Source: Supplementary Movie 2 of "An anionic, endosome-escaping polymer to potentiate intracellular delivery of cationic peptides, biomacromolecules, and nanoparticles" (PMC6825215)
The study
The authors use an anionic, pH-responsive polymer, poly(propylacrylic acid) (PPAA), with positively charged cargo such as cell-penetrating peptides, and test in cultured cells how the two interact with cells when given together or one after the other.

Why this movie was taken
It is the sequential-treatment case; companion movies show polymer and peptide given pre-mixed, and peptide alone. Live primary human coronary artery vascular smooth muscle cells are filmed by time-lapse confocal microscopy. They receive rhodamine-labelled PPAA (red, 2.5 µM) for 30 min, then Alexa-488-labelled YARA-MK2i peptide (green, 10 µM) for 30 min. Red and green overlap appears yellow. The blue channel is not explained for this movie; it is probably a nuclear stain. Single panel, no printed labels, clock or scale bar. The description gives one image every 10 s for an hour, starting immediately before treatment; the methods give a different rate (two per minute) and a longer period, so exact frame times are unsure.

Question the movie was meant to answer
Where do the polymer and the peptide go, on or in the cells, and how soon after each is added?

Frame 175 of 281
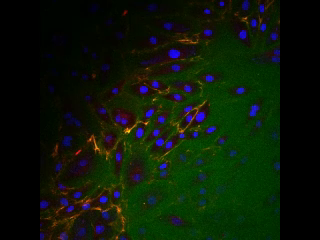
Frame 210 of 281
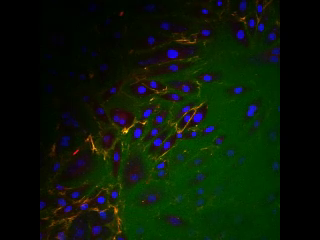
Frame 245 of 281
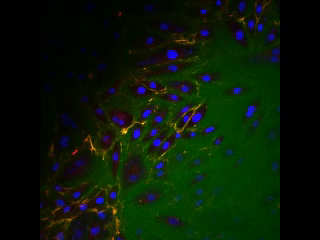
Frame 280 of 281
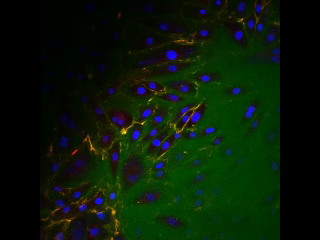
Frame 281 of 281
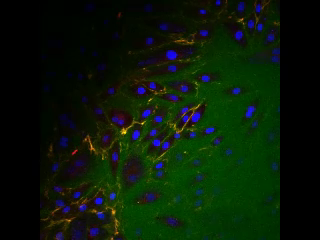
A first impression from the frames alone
One cell fills with peptide in nucleus and cytoplasm together while its neighbours stay dark. Seen: the nucleus goes from peptide-poor to nearly the medium's level over roughly 20 frames, with no vesicle stage, no displacement and no change in neighbours. Inference: sudden loss of the plasma membrane barrier is likeliest, because the signal approaches but does not exceed the medium. It happens about 90 frames after peptide arrival in a cell touching heavy polymer, so local membrane damage by polymer-peptide deposits, light damage and chance death are all possible. Abrupt endosomal escape would be more interesting but should not simply track the medium level. It is one cell, so the link to polymer is not established.

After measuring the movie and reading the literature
One cell suddenly leaks full of peptide
Near the end of the movie, one of about 50 tracked muscle cells abruptly lets the labelled peptide into its cytoplasm and nucleus, towards the level outside, while its polymer-marked edge is disturbed; this looks more like a cell losing its membrane barrier than delivery through vesicles, but no test of membrane damage was made.

First, what is missing: no death dye, washout, z-stack or later footage exists for this cell, so barrier loss is inferred and its cause is untested. The count is one of 49 tracked nuclei in one field, with no clear repeat in two other movies.

Muscle cells coated with PPAA and bathed in green cationic peptide mostly exclude it, appearing as dark shapes in a bright bath. One small cell in the polymer-rich lower-left group stops excluding it. Its nucleus sits at 24-25 grey levels until frame 258, begins rising at 259 and averages 52 at the end; the cytoplasm starts within about two frames. The medium is 57-66 and steady. The next largest gain among tracked nuclei is 5.5 against 26.7. Blue signal, nuclear size and position hold, and the green becomes more even, not more spotted.

Two corrections to the first reader. The cell edge does change: the polymer ridge on its upper border fades from 70 to 50 at frames 257-265, and the surrounding red pattern changes more than at any of 45 other nuclei (0.79; next 0.90). And the steepest step, at 265-266, falls on a periodic video refresh, so its sharpness is not trustworthy.

Simultaneous filling of both compartments towards the outside level, with no visible vesicle stage and a disturbed border, favours plasma-membrane failure (about 65%). Direct translocation in a living cell is the main rival, documented for another cationic peptide and consistent with the unchanged nucleus. Endosomal escape, the paper's mechanism, fits poorly. Polymer is not shown to be the cause: this cell ranks only 13th of 56 for local polymer. Light damage is a known hazard, but neighbours under the same scan stayed dark.

In the pre-mixed movie one small rounded cell brightens slowly and ambiguously, while another contracts and stays dark. The peptide-only movie has no clear case.

Supplementary Fig. 15 shows this very field, but cropped to its centre; the target cell lies outside the crop. Supplementary Figs 11 and 16 and Fig. 3 do not show the event. The paper reports normal bulk viability and no LDH leak at this dose, which one cell in about fifty does not contradict. Single-cell peptide entry through the plasma membrane is known; what remains new is one instance after PPAA pretreatment. It is a modest caution that a filled cell need not be a successfully treated one.

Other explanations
(a) Transient direct translocation through the plasma membrane of a living cell; about 18%. For: diffuse cytosolic filling of some cells from outside is published (PMC8639150), and nuclear blue, area and position stay normal. Against: the border is disturbed at the same moment, one cell only, about 93 frames after peptide arrival. Cannot be separated from leak without a death dye or washout.
(b) Cell thins, lifts or retracts so that medium enters the optical section; about 10%. For: border reorganised, green tends to medium level. Against: blue, nuclear area and position unchanged; red over the body kept (31.8 to 29.0, medium 4-9).
(c) Sudden endosomal escape; about 4%. For: the paper's main mechanism. Against: no green puncta seen to fade, sustained rise towards the outside level.
(d) Video-coding artefact; about 3%. For: refresh at 266. Against: rise begins at 259, continues to 281, follows the cell outline, absent elsewhere at the same refreshes.
Possible cause inside the main explanation, light damage with a labelled arginine-rich peptide (PMC3056768): for, repeated scanning of rhodamine and Alexa-488; against, neighbours under the same scan stayed dark.

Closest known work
Nearest opened: PMC8639150 (passages). Same: a fluorescent cationic cell-penetrating peptide (CPP) in the medium gives diffuse cytosolic staining in some cells, by direct translocation. Differs: other peptide and cells, no anionic polymer, and it tested laser damage, endosomal escape and propidium iodide death.
PMC3056768 (opened, passages). Same: light on a labelled arginine-rich peptide can permeabilise the plasma membrane. Differs: washed cells, intense light, over 95% of irradiated cells destroyed within seconds.
PMC6825215 (source, opened). Same system; bulk assays report no leak.
PMC11292251 (abstract only): oligoarginine enters single E. coli after membrane leakage.
Left as new: only that 1 cell in a PPAA-then-peptide field fills from outside as its polymer-marked border changes. None of the searches returned that for PPAA.

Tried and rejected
Defocus, drift, frame duplication: rejected.
Pure coding artefact: rejected for the rise, accepted as contributing to the 265-266 step.
Other filling cells in the main movie: none found; the frame-232 step is a tracking switch, and smaller hits are dim nuclei or gains under 10 grey levels.
Border change as a general late effect: rejected; target is lowest of 46 sites.
Polymer load as sufficient cause: not supported.
Movie 1: (249,39) rises from 0.52-0.65 to about 1.03 of local green over about 60 frames in a small rounded cell with changing shape, so leak, lifting and shrinkage cannot be told apart; (227,41) has a bright deposit on the nucleus. A cell near x 118 contracts and rounds but stays peptide-dark, so rounding alone does not admit peptide.
Movie 3: top hit (138,210) is a small weak nucleus, 0.27 to 0.54, gradual.
Positive control: the same scan returns the known event as top hit in the main movie.

